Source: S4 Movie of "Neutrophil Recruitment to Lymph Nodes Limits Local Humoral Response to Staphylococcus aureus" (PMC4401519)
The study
The authors inject Staphylococcus aureus (killed particles or live bacteria) under the skin of mice near the inguinal lymph node, film the node in the living animal by two-photon microscopy, and study neutrophils, B cells and antibody production there.

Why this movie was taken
It is part of the description of the node after immunization with killed bacteria. A LysM-GFP mouse received unlabeled S. aureus bioparticles 12 h before imaging. Green: LysM-GFP, strong in neutrophils and weaker in other myeloid cells. Red: dsRed B cells transferred from a donor mouse (24 h before imaging, per the figure legend). Gray (may look pinkish): blood vessels, intravenous Evans Blue. Blue is not explained in this caption; in the related figure it is collagen (second harmonic signal). The bacteria are not labeled. Single panel; Z = 50 µm; one stack every 12 s for 60 min; printed clock 0:00:00 to 0:59:48; scale bar 100 µm. The file has repeated frames (395, about 300 distinct).

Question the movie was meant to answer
Where are neutrophils and B cells in the immunized node relative to each other and to the vessels, and how does each move over an hour?

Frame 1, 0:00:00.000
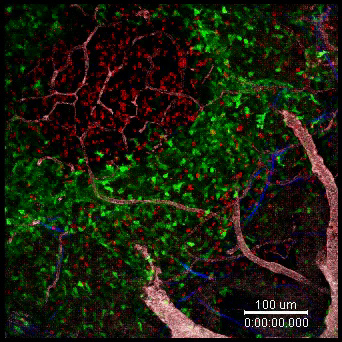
The inguinal lymph node brings lymph-borne antigen, phagocytes and lymphocytes together in separate compartments. B cells normally enter from blood across high endothelial venules and follow CXCL13 into follicles, where they crawl over a stromal network and survey antigen. Neutrophils are scarce in a resting node, but inflammation can recruit them through blood or lymph. Here, 12 h after killed S. aureus was given, the experiment asks where the two populations sit and whether their movements bring them together.

The compartments are sharply drawn at the start. Transferred dsRed B cells have homed into a follicle a few hundred micrometres across, threaded by fine capillaries; its dark gaps probably hold unlabeled host B cells and stroma. LysM-GFP cells are nearly absent from its core but crowd its border and the surrounding tissue, probably interfollicular and medullary. The brightest compact cells are likely neutrophils, while dimmer, diffuse signal may come from macrophages and other myeloid cells. Scattered B cells share this myeloid-rich zone, perhaps in transit, so contact is possible outside the follicle. Larger vessels and collagen strands lie on the side away from the follicle. Some GFP cells overlie vessels, but through 50 µm of depth that does not establish contact, and one frame cannot show motility or recruitment.

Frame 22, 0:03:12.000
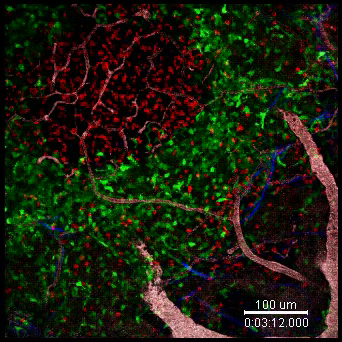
The two populations keep their compartments but differ sharply in mobility. In the follicle, dsRed B cells crawl enough to rebuild the whole mosaic in three minutes, with a typical net displacement of 3-4 µm in a minute, yet the B-cell zone keeps its outline. This fits wandering over the stroma, held there probably by CXCL13. Most LysM-GFP cells outside shift only about 1 µm in the same time, which suits resident macrophages or arrested neutrophils better than a patrolling population.

A few are motile. A bright GFP cell that starts on the tip of the curved vessel slides off it, polarizes and stretches among the dsRed B cells lying between that vessel and the small vessel coming from the follicle. Where the two signals overlap, around 0:02:00 to 0:02:40, it may be touching B cells, though depth overlap could look alike.

Bright GFP spots appear along the large vessel and mostly last one 12 s stack, as expected of leukocytes carried or rolling in blood. A GFP-positive stretch also flashes on a follicular capillary, possibly a cell squeezing through. Neither shows exit into tissue. Thin capillaries fade and refill, either from uneven flow or slight focus shifts, so this is not vessel growth.

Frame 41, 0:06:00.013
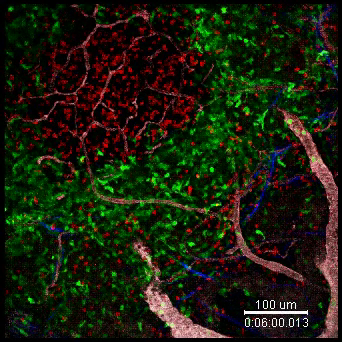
Leukocytes keep passing along the node's larger vessels while a small minority of myeloid cells crawls through the tissue. Several compact GFP cells now sit along both large vessels, where few or none showed at 0:03:12. Most such cells are seen in a single stack, but around 0:06:00 some stay for nearly a minute. Cells in free flow should be smeared or missed by scanning, so these are probably neutrophils or monocytes rolling or briefly adhering to venular endothelium. None can be followed into tissue, so recruitment across the wall remains unproven.

In the tissue, a bright GFP cell comes into view as a small spot near the curved vessel at about 0:04:15, stretches and crawls toward that vessel's wall, as a motile neutrophil would. It seems to rise from outside the imaged depth. The other crawler continues through the B cells beside the curved vessel toward the small vessel from the follicle, overlapping dsRed near 0:05:00 to 0:05:30. By contrast, a branched GFP cell near one large vessel and the cells at the follicle edge barely shift.

dsRed B cells again reshuffle inside an unchanged follicle border, while some dsRed cells outside stay put. At the follicle base, a dsRed-GFP overlap persists, possibly contact, but depth overlap could explain it.

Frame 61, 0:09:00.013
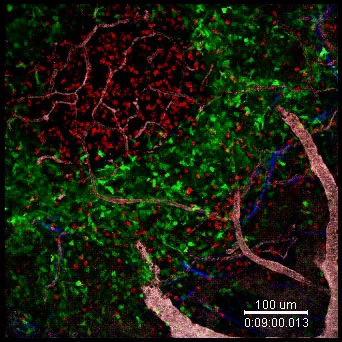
A myeloid cell walks out of the tissue onto a small vessel. The GFP cell that had been crawling among the B cells beside the curved vessel covers about 40 µm in seven minutes, merges in view with a GFP cell at the end of the vessel running from the follicle (the linking vessel), and from about 0:08:24 GFP signal moves along that vessel toward the follicle, with a dsRed cell close beside it. If it is one cell, it came from tissue rather than blood, so it is probably crawling on the outer side of the wall, as neutrophils or other myeloid cells can.

The second crawler reaches the wall of the curved vessel by about 0:08:00, creeps along it and is lost there just after 0:09:00. It may have gone beneath the vessel or dimmed with depth, so entry into the lumen cannot be claimed.

Contact with the large vessels stays brief: the GFP cells lining both at 0:06:00 are gone by 0:09:00, although one creeps some 15 µm along the outer vessel in about a minute first. This fits rolling or short adhesion.

At the follicle base, the dsRed-GFP overlap has separated, so it was a short contact or a crossing in depth. B cells keep reshuffling, and GFP cells still do not invade the core.

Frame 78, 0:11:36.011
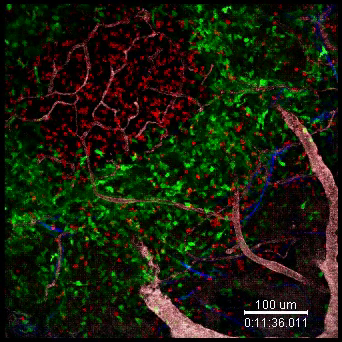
The myeloid cell on the linking vessel keeps following it toward the follicle. Its GFP signal moves about 15-20 µm in this interval, with a dsRed cell moving at its side until about 0:11:00, which looks like a myeloid cell and a B cell travelling together for two minutes, although overlap in depth cannot be ruled out. So slow and steady a passage is crawling, not blood flow.

Leukocytes keep arriving along the outer large vessel. After none showed there at 0:09:00, GFP cells appear at successive sites, and two now lie on its upper stretch. Most are seen for one stack only, which favours rolling or very brief adhesion, though single cells cannot be linked between stacks and none is seen leaving.

In the tissue, a compact GFP cell now sits beside the collagen strand near this vessel, where there was none. Two rounded GFP cells, one in the sparse tissue between the vessels and one deep in the myeloid zone, have stretched while barely moving, as neutrophils do when they polarize. The branched cell and the cluster below the follicle remain.

At the follicle base, a few small GFP spots come and go among the outermost B cells near the capillaries. They may be myeloid cells probing the margin or cells inside capillaries. The core stays free of them, and dsRed cells remain crowded beside the curved vessel's tip.

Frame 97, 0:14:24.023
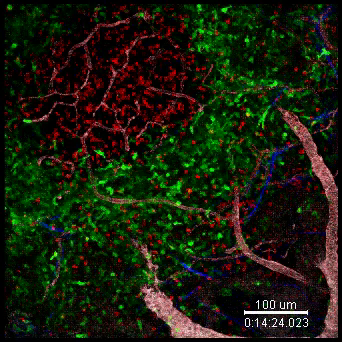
Leukocytes use the node's small vessels in two ways. Inside the follicle's capillaries, neutrophils or monocytes are probably squeezing through: at about 0:13:00 GFP signal stretches along capillaries at the follicle's top and outer side and along one in the myeloid zone, then most of it clears within about half a minute, and by 0:14:24 an elongated signal fills the end of the outer-side capillary again. At 0:13:12 a GFP streak likewise fills the far branch of the linking vessel for a single stack. Such brief, vessel-shaped signals fit passage through the lumen.

The crawling GFP cell on the same linking vessel behaves quite differently. It advances only about 15 µm toward the follicle and lies partly to one side of the dye-filled lumen, so it is probably on the outside of the wall.

The outer large vessel shows GFP cells at changing sites and then almost none, again without visible exit.

In the tissue, the cell beside the collagen strand has left or moved out of depth, and the stretched cell between the vessels is compact again. Near the outer vessel's tip, a GFP cell or closely apposed pair looks longer and thinner, perhaps polarizing. B cells still reshuffle within the follicle, while the dsRed group by the curved vessel has loosened.

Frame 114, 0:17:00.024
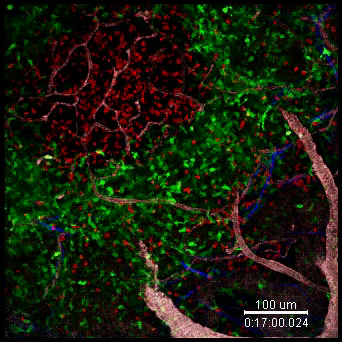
Myeloid cells keep meeting B cells at the follicle margin rather than in its core. An elongated GFP cell among the outermost B cells, in place since the start, still holds position, and from about 0:16:00 dsRed signal overlaps it and is still there at 0:17:00. A B cell crawling against a parked neutrophil or macrophage would look like this, but two cells stacked in depth could too, and nothing shows antigen transfer.

On the linking vessel, the GFP crawler reaches its middle by about 0:15:45. It has covered some 55 µm in seven minutes, about 8 µm per minute toward the follicle, and now pauses.

Capillary transit gains support. The GFP signal in the outer-side capillary clears by 0:14:48, a brief spot appears on an inner follicular capillary near 0:15:36, and by 0:17:00 bright GFP signal lies in the arched capillary at the follicle's outer lower margin, probably a leukocyte squeezing through.

GFP cells again change sites along the outer large vessel, with no visible exit. Between the vessels, the stationary GFP cell elongates again, so it probably repolarizes without migrating. B cells reshuffle inside an unchanged border.

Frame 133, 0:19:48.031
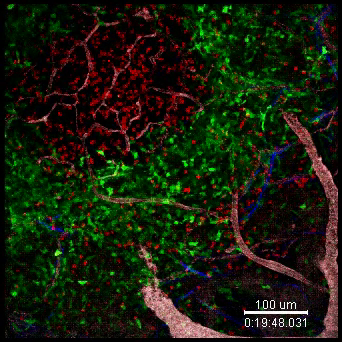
Leukocytes are moving inside the follicle's capillaries, and one passage can now be followed. The GFP signal in the arched capillary at the outer lower margin advances about 15 µm by 0:17:24, stretches around the bend over roughly 50 µm by 0:17:48, and is gone by 0:18:24. The early pace, tens of µm per minute, is far slower than normal capillary blood flow, so a neutrophil or monocyte was probably wedged, squeezed along and then released. The long signal may be one cell smeared during the stack or several in file. A brief GFP spot on the outer-side capillary near 0:19:00 and a GFP-filled loop below the follicle at 0:19:48 suggest further transits.

The crawler on the linking vessel behaves otherwise: it turns back some 10-15 µm by 0:18:00, then resumes toward the follicle by 0:19:00. Reversal on one vessel segment is active crawling, not carriage by blood.

The parked GFP cell at the margin stays, but its dsRed overlap comes and goes, fitting repeated brief B-cell encounters or crossings in depth. The compact GFP cell beside the outer vessel's tip disappears by 0:17:48 without visible exit into tissue. B cells reshuffle, and the compartments hold.

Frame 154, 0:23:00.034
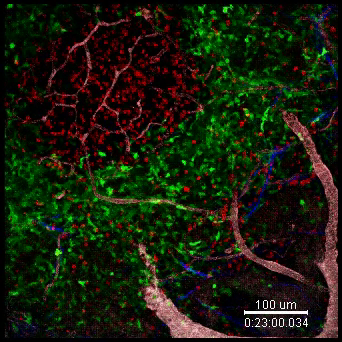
A second myeloid cell joins the linking vessel, and it comes from the tissue. A bright GFP cell climbs from the myeloid zone below the vessel, reaches its wall by about 0:21:15, crosses to the opposite edge near 0:22:36 and by 0:23:00 has stretched along it, heading toward the follicle at about 10 µm per minute. A cell that arrives from tissue and straddles the vessel from one side to the other is probably crawling on its outer surface. The first crawler has meanwhile moved on to the vessel's proximal half. Both are likely neutrophils, though other LysM-positive cells remain possible.

Below the follicle, by contrast, the GFP-filled loop largely clears within 36 s, as a transit should. New GFP cells also appear on both large vessels, without visible exit.

dsRed B cells remain plentiful where this vessel nears the curved one and form a denser strip just beside the latter by 0:23:00. They shift about within a lasting group, which may mark a B-cell route or a favoured perivascular site. In the follicle, B cells reshuffle around a gap that stays sparse, perhaps stroma or unlabeled cells. The parked GFP cell and a neighbour hold the lower margin and none enters the core.

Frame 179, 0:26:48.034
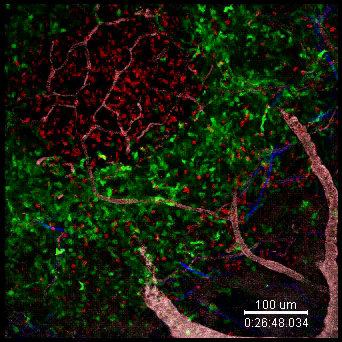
Myeloid cells are shuttling along the linking vessel. The first crawler turns at about 0:23:20, roughly 75 µm short of the far end where it mounted the vessel, and heads back; the second, coming from the far end, reaches the middle by about 0:24:00. Their signals meet there, so single identities are lost, but by 0:26:48 one lies mid-vessel and moves outward again while another stays nearer the follicle. The disappearance of the distal patch is therefore movement, not detachment. At roughly 10 µm per minute with sharp turns, this resembles patrolling; monocytes patrol inside vessels at similar speeds [PMC5742122], but the arrival from tissue favours crawling outside the wall.

Turnover along the large vessels continues, still without visible exit.

Inside the follicle, a small GFP spot appears beside a capillary segment near its myeloid-side edge by 0:25:36 and is still there at 0:26:48. A slowed intravascular cell is possible, but so is a perivascular or tissue cell coming into the imaged depth.

At the lower margin, the parked GFP cell regains dsRed overlap by 0:26:12, extending the pattern of intermittent encounters or depth crossings. The dsRed group near the curved vessel is somewhat thinner at 0:26:48. Follicular B cells reshuffle, but the sparse gap within the capillary loop remains.

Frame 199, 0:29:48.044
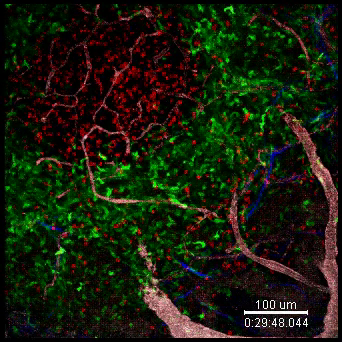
A GFP cell now appears among the B cells themselves, so exclusion from the follicle may not be absolute. From about 0:26:48 to 0:28:48 a GFP spot holds one place inside the follicle, some 25 µm from the nearest clear capillary, and then a dsRed signal overlaps it. A myeloid cell visiting B-cell tissue and meeting a B cell would look so, as would a cell in an unseen capillary crossed in depth. The other spot, beside a capillary segment higher in the follicle, flickers without moving.

On the linking vessel, one crawler travels outward, about 25-30 µm toward the curved vessel between 0:26:36 and 0:29:24, reversing the inward route. Myeloid cells thus use this vessel in both directions.

Flow through small vessels fluctuates. At 0:29:48 a capillary arch within the follicle's lower part and the linking vessel's first segment brighten together with Evans Blue, and a segment in the upper myeloid zone had filled earlier. Dye marks plasma, so this probably reflects changing blood-cell packing or release of a leukocyte plug, though a small depth shift could contribute. More GFP cells line the outer vessel, without visible exit. The parked margin cell remains, and B cells keep reshuffling within their border.

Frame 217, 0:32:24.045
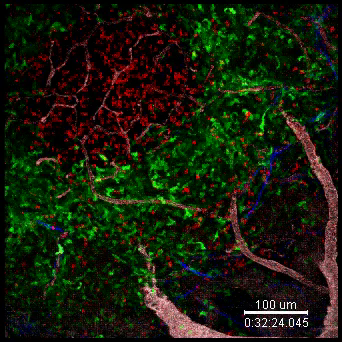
Flow through the follicle's small vessels fluctuates rather than switching lastingly. The capillary arch in the follicle's lower part, bright with Evans Blue at 0:29:48, is dim by 0:30:12, refills for about a minute around 0:31:00 and is dim again by 0:32:24. The small loop below the follicle becomes clearly filled by 0:31:36 and stays so, and the capillary crossing the upper myeloid zone fills by 0:32:00, with GFP signal along it. Passing leukocytes or uneven blood-cell packing could do this; slight depth shifts could contribute.

On the linking vessel the crawlers part company. One turns and heads toward the follicle, covering about 25 µm by 0:32:24; the other lingers near the far end and is fading there by then, having perhaps left the wall or the imaged depth.

GFP cells thin out along the outer large vessel after 0:31:00, without visible exit. A brief GFP spot on an inner follicular capillary near 0:31:36 suggests another transit.

Inside the follicle, a small GFP-dsRed overlap lasts until about 0:30:36, then fades: a short contact or crossing in depth. The parked margin cell stays, and B cells reshuffle within their border.

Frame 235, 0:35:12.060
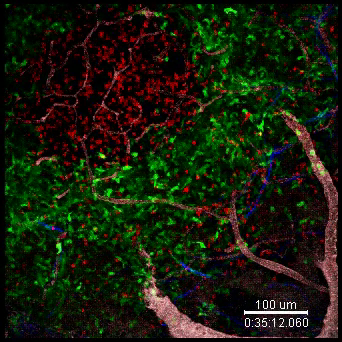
B cells shift toward the far end of the linking vessel. dsRed cells have stayed plentiful around this junction throughout, but those right beside the vessel's end thicken from about 0:34:12 and are dense by 0:35:12. This looks like local movement within a lasting group, possibly tied to a venule; no entry through a wall is seen. Along the same vessel a GFP crawler reaches its most follicle-ward position so far by about 0:35:00 and is about to be the only clear one there, the cell near the far end having gone by 0:32:36.

On the outer large vessel, leukocyte adhesion becomes firmer for a time. After the lull, several GFP cells line its upper stretch from about 0:33:20, and some stay a minute or more while creeping downstream, away from the tip, rather than vanishing after one stack.

Inside the follicle, a small GFP signal beside a short capillary is present from about 0:33:24, at the site where a spot first showed at 0:25:36, and shifts only some 10 µm. A perivascular cell or slowed leukocyte is likeliest. Another GFP spot nearer the margin vanishes within 36 s.

Near the outer vessel's tip, the long GFP cell shortens without relocating, probably retracting a process. The parked margin cell stays but becomes more compact, and B cells keep reshuffling.

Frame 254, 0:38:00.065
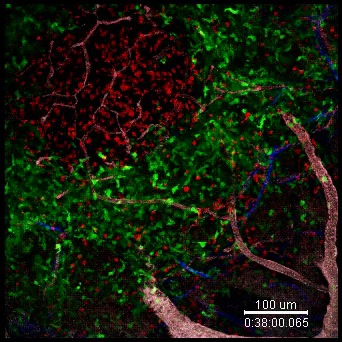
Another myeloid cell crawls from tissue onto the linking vessel, right where B cells gather. At 0:35:36 a bright GFP cell lies in the myeloid zone just below the vessel's far end. By 0:36:36 it has moved up to it, about 0:36:48 to 0:37:36 its signal overlaps dsRed cells there, and by 0:38:00 it lies on the vessel and is moving toward the follicle. This is the second clear arrival from tissue below the vessel, so a perivascular path is far likelier than adhesion from the blood. The brief overlap could be a contact made on the way, but exchange is not shown. Mid-vessel, the earlier crawler turns and moves outward again.

Inside the follicle, the small GFP signal beside the short capillary is still there after more than four minutes, only changing shape. Simple transit looks unlikely; an arrested leukocyte or perivascular myeloid cell fits better. The site about 25 µm from the nearest clear capillary lights up again: a GFP spot is clear from about 0:35:12 to 0:36:24 and overlaps dsRed into 0:38:00, a renewed encounter or crossing in depth.

GFP cells turn over along the outer vessel, the parked margin cell keeps its dsRed overlap, and B cells reshuffle within their border.

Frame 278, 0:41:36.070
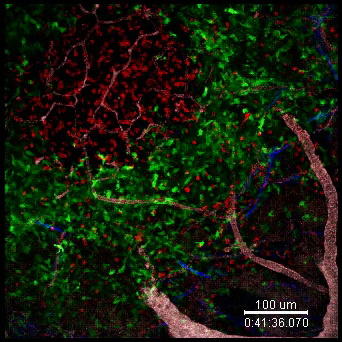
A GFP cell now lingers within B-cell tissue, so exclusion of myeloid cells from the follicle is not absolute. At the site that lit up earlier, clear GFP signal appears by 0:39:12, stays through 0:41:36 and shifts little, about 25 µm from the nearest clear capillary. It is probably a neutrophil or other myeloid cell pausing among B cells, though an unseen capillary remains possible. The other GFP signal beside the short capillary also persists, again favouring an arrested or perivascular cell.

On the linking vessel, the cell that had just climbed on from the tissue crawls inward about 45 µm in four minutes, roughly 11 µm per minute, and joins the other crawler in the middle by about 0:41:00. The empty far end and the longer mid-vessel signal are this one movement, not detachment. B cells remain gathered at the end it left.

GFP signal lines the arched capillary at the follicle's myeloid-side margin from about 0:39:12 to 0:41:00 and then clears, fitting slow, narrow-lumen passage or a cell beside the wall.

The parked margin cell branches without relocating, as if probing its surroundings, and keeps its dsRed overlap. The outer vessel again empties of GFP cells without visible exit.

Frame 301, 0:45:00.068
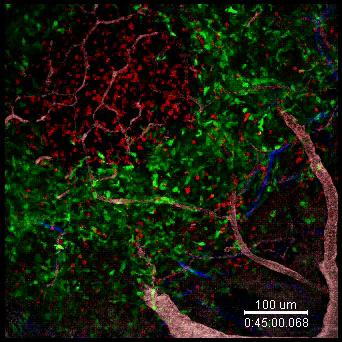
The myeloid cell amid the B cells sinks from view without leaving a visible path. Its GFP signal shrinks from 0:42:12 and is weak by 0:43:00, but a fainter signal shows at the same place near 0:44:12. As this site has brightened and faded several times, a cell staying there while shifting in depth explains it as well as arrivals and departures. The GFP signal beside the short capillary persists, so two spots inside the follicle's outline hold myeloid cells for many minutes.

On the linking vessel two crawlers move to and fro within its middle 40-45 µm, one reaching its closest to the follicle near 0:43:30 before turning. Neither leaves the wall.

From 0:43:12, vessel segments appear at the follicle's outer edge while the gap in its capillary loop looks emptier. Such separated changes may reflect a small depth shift as much as flow, so neither new perfusion nor B-cell departure can be inferred.

At the lower large vessel's tip, an elongated GFP signal about 30 µm long lies along the tributary junction by 0:45:00, probably leukocytes crawling or adhering. GFP cells still change sites on the outer vessel, without visible exit. The parked margin cell holds position but draws in its branches, consistent with probing without migration.

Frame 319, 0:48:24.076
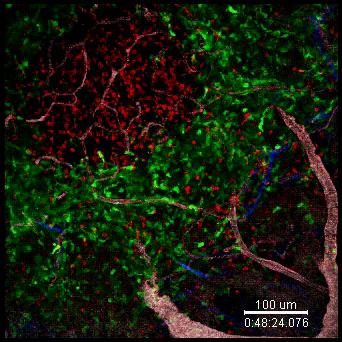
Myeloid cells spread out again along the linking vessel. One crawler leaves the middle at about 0:45:30 and moves outward some 25-30 µm toward the curved vessel by 0:48:24, about 8-9 µm per minute, while another turns near the proximal end and follows more slowly. The spot that stands out at the far end is thus a returning crawler. B cells concentrate beside the curved vessel's tip from about 0:46:24, ahead of it, so the two populations again draw close at this end.

The elongated GFP signal at the lower large vessel's tip is still present near 0:46:12 but has largely cleared by 0:48:00, as if neutrophils or monocytes detached or crawled on; no exit is seen.

Inside the follicle, the GFP signal beside the short capillary is still clear and somewhat brighter at 0:48:24, about 15 minutes after it became continuous there. It is not a cell in transit; an arrested leukocyte or perivascular myeloid cell fits. The parked margin cell stays.

Capillaries brighten and dim at several places. Near 0:47:00 a loop at the follicle's myeloid-side edge fills briefly, and the central capillary then dims for about half a minute, which looks more like shifting flow than a general depth change. B cells reshuffle within the same border.

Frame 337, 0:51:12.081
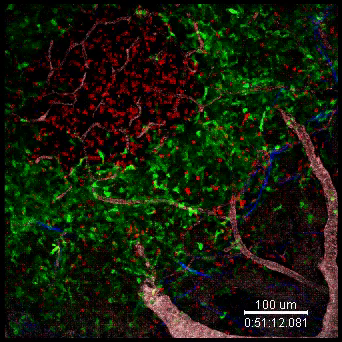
Blood flow appears to switch between two neighbouring small vessels. From about 0:50:00 a looped capillary at the follicle's myeloid-side edge fills with Evans Blue, and at 0:51:12 the central follicular capillary, well filled at 0:49:24, abruptly loses most of its dye. Cells nearby stay equally sharp, so uneven perfusion, perhaps a leukocyte plug or changed blood-cell packing, is likelier than depth drift.

A myeloid cell still holds inside the follicle: the GFP signal beside the short capillary stays clear through 0:51:12 with only small changes of shape, so an arrested or perivascular cell fits best. By contrast, a GFP spot in the outer-side capillary at 0:49:48 is gone by 0:50:12, as expected of a passing cell.

The parked margin cell loses most of its dsRed overlap by about 0:50:00 but keeps its place, so the encounter, or crossing in depth, ended without the myeloid cell migrating.

On the linking vessel one crawler has reached the far end by about 0:49:30 and lingers there beside the gathered B cells, while another comes up behind it to within about 25 µm. GFP cells on the outer vessel keep changing sites, without visible exit. B cells reshuffle within their border.

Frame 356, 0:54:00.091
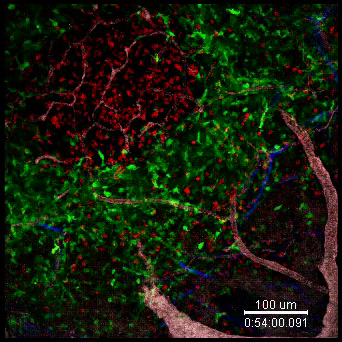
The myeloid cell inside B-cell tissue shows itself more fully. The GFP signal beside the short capillary in the follicle's upper part, present at this place since about 0:33:00 and first glimpsed at 0:25:36, brightens from 0:51:12 and by 0:53:00 is bright and branched, holding position through 0:54:00. Short processes without displacement suggest a macrophage or arrested neutrophil probing in place. Its gradual brightening could mean that it moved further into the imaged depth, and the faint capillary at its side makes a perivascular position likely.

The central follicular capillary, almost empty at 0:51:12, refills with Evans Blue within 24 s and stays filled, while the looped capillary at the myeloid-side edge empties at the same moment. Such an exchange in step points to redirected flow, as if a plug had cleared.

GFP signal persists where a capillary ends at the lower margin, and the parked cell nearby also holds. On the linking vessel, one GFP cell stays at the far end as the adjacent B-cell group loosens, while another turns at about 0:51:00 and crawls back toward the follicle. Outer-vessel cells turn over without visible exit, and B cells reshuffle.

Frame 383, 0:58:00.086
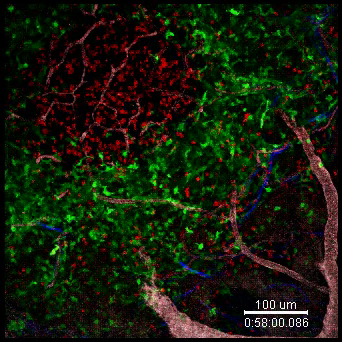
Myeloid cells can hold position inside B-cell tissue while changing shape. The GFP cell in the follicle's upper part keeps its place through 0:58:00, some 25 minutes after it became continuously visible there, but its short processes are reduced. dsRed B cells crowd just beside it at the end, which permits contact without demonstrating it. The parked margin cell remains elongated until about 0:57:24, then is compact by 0:58:00. It probably retracted a process, though a shift in depth could shorten it too.

On the linking vessel about three GFP cells are now spread along its distal half: one works back toward the follicle until about 0:57:30, the others shift by only 10-20 µm near the far end. All keep to the vessel, so patrolling of this wall continues.

The small vessel loop beside the collagen strand is well filled by 0:54:24 and then fades, while the follicle's central capillary remains filled, again uneven flow. dsRed cells still gather near the curved vessel. On the outer vessel a few GFP cells stay for two minutes or more and creep downstream, a firmer adhesion than the usual single-stack passage, again without visible exit. Follicular B cells reshuffle within the same border.

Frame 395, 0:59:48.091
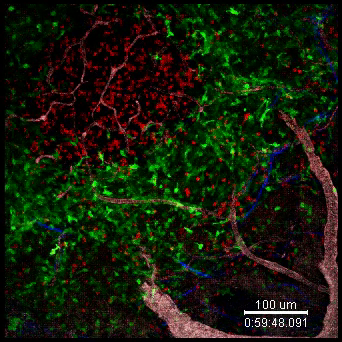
The node ends the hour with its compartments intact: dsRed B cells reshuffle inside the follicle, while LysM-GFP cells mostly remain outside, the great majority of them hardly moving. The exceptions persist. The GFP cell in the follicle's upper part has held its place for more than 25 minutes beside densely packed B cells, and a smaller GFP signal stays within the lower capillary network. The parked margin cell, present since the first frame, lengthens again by 0:58:24, so its compaction was brief and fits probing without migration.

By 0:58:36 Evans Blue fills a capillary joining the follicle's lower margin to the linking vessel, then thins. This supports a direct connection, probably follicular capillaries draining into a venule. Another edge capillary fills only near 0:58:24, and the loop beside the collagen fades, so its filling was not lasting.

GFP crawlers still occupy the linking vessel, with B cells gathered near its far end, and they have travelled it both ways since 0:08:24. On the outer vessel a few GFP cells creep downstream, and a new one appears at its edge by 0:59:36. Across the hour, slow crawling along a small vessel, brief contact with large ones and close proximity to B cells are supported; extravasation and antigen transfer are not shown.

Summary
Twelve hours after killed S. aureus, this node keeps its B cells and myeloid cells in adjoining compartments that move very differently. Transferred dsRed B cells wander inside a capillary-threaded follicle, typically 8-9 µm from their start after four minutes, while its border holds from 0:00:00 to 0:59:48, probably under CXCL13 guidance. LysM-GFP cells crowd the border and surrounding tissue, and about 85% of those tracked shift less than 4 µm in four minutes, so sedentary myeloid cells or arrested neutrophils dominate. A motile minority crawls. From about 0:08:24 to the end, GFP cells travel to and fro along the linking vessel at roughly 8-11 µm per minute, turning several times. At least two of them (0:21:15, 0:37:36), and probably the first, walk onto it from tissue, so they are probably outside its wall. On the outer large vessel, by contrast, about 80% of GFP sightings last a single 12 s stack, and no adherent population builds up. One probable squeezing passage crosses a capillary at the follicle's margin at 0:17:00–0:18:24. Two GFP cells hold sites within the follicle, one of them to the end. Evans Blue filling of small vessels fluctuates, once switching between neighbours at 0:51:12–0:51:36. Neither exit from vessels nor antigen transfer is shown.

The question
The movie answers both parts. B cells concentrate in the follicle, with scattered cells outside; LysM-GFP cells surround it, mix with those scattered B cells and lie along vessels, as at 0:00:00, 0:29:48 and 0:59:48. Neutrophils are known to collect in medullary and interfollicular areas after vaccination [PMC6881817]. Follicular B cells move most, dsRed cells outside less, with about a third nearly still, and GFP cells least, like the margin cell parked all hour. The populations come closest at the follicle margin and where the linking vessel nears the curved vessel. There, GFP cells crawl among B cells before mounting the vessel, and one seems to travel beside a dsRed cell at about 0:09:00–0:11:00. LysM-GFP alone does not separate neutrophils from other myeloid cells, and overlap does not prove contact.

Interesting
The shuttling on the linking vessel is the clearest behaviour. Patrolling monocytes move at similar speeds inside vessels, with sharp turns [PMC5742122], but arrival from tissue and straddling of the lumen favour a path outside it, like the channel around high endothelial venules where lymphocytes crawl [PMC9715433]. I am sure of the shuttling, fairly sure of the side, unsure of the cell type. Intravenous anti-Ly6G, a wall label and thin optical sections would settle these.

dsRed cells stay plentiful where the linking vessel nears the curved vessel, as denser or looser clumps that shift place. This could be an entry route or a perivascular niche shared with the crawlers. I am sure of the group, unsure of its cause. PNAd labelling and tracking newly injected B cells, with and without L-selectin blockade, would test it.

A GFP cell beside a short capillary in the follicle's upper part is glimpsed from 0:25:36, continuous from about 0:33:00 and branched by 0:53:00. It could be a macrophage, an arrested neutrophil or a perivascular cell. I am fairly sure it stays, unsure of its identity. Ly6G and CD169 labelling and labelled bacteria would show what it is and whether it carries antigen.

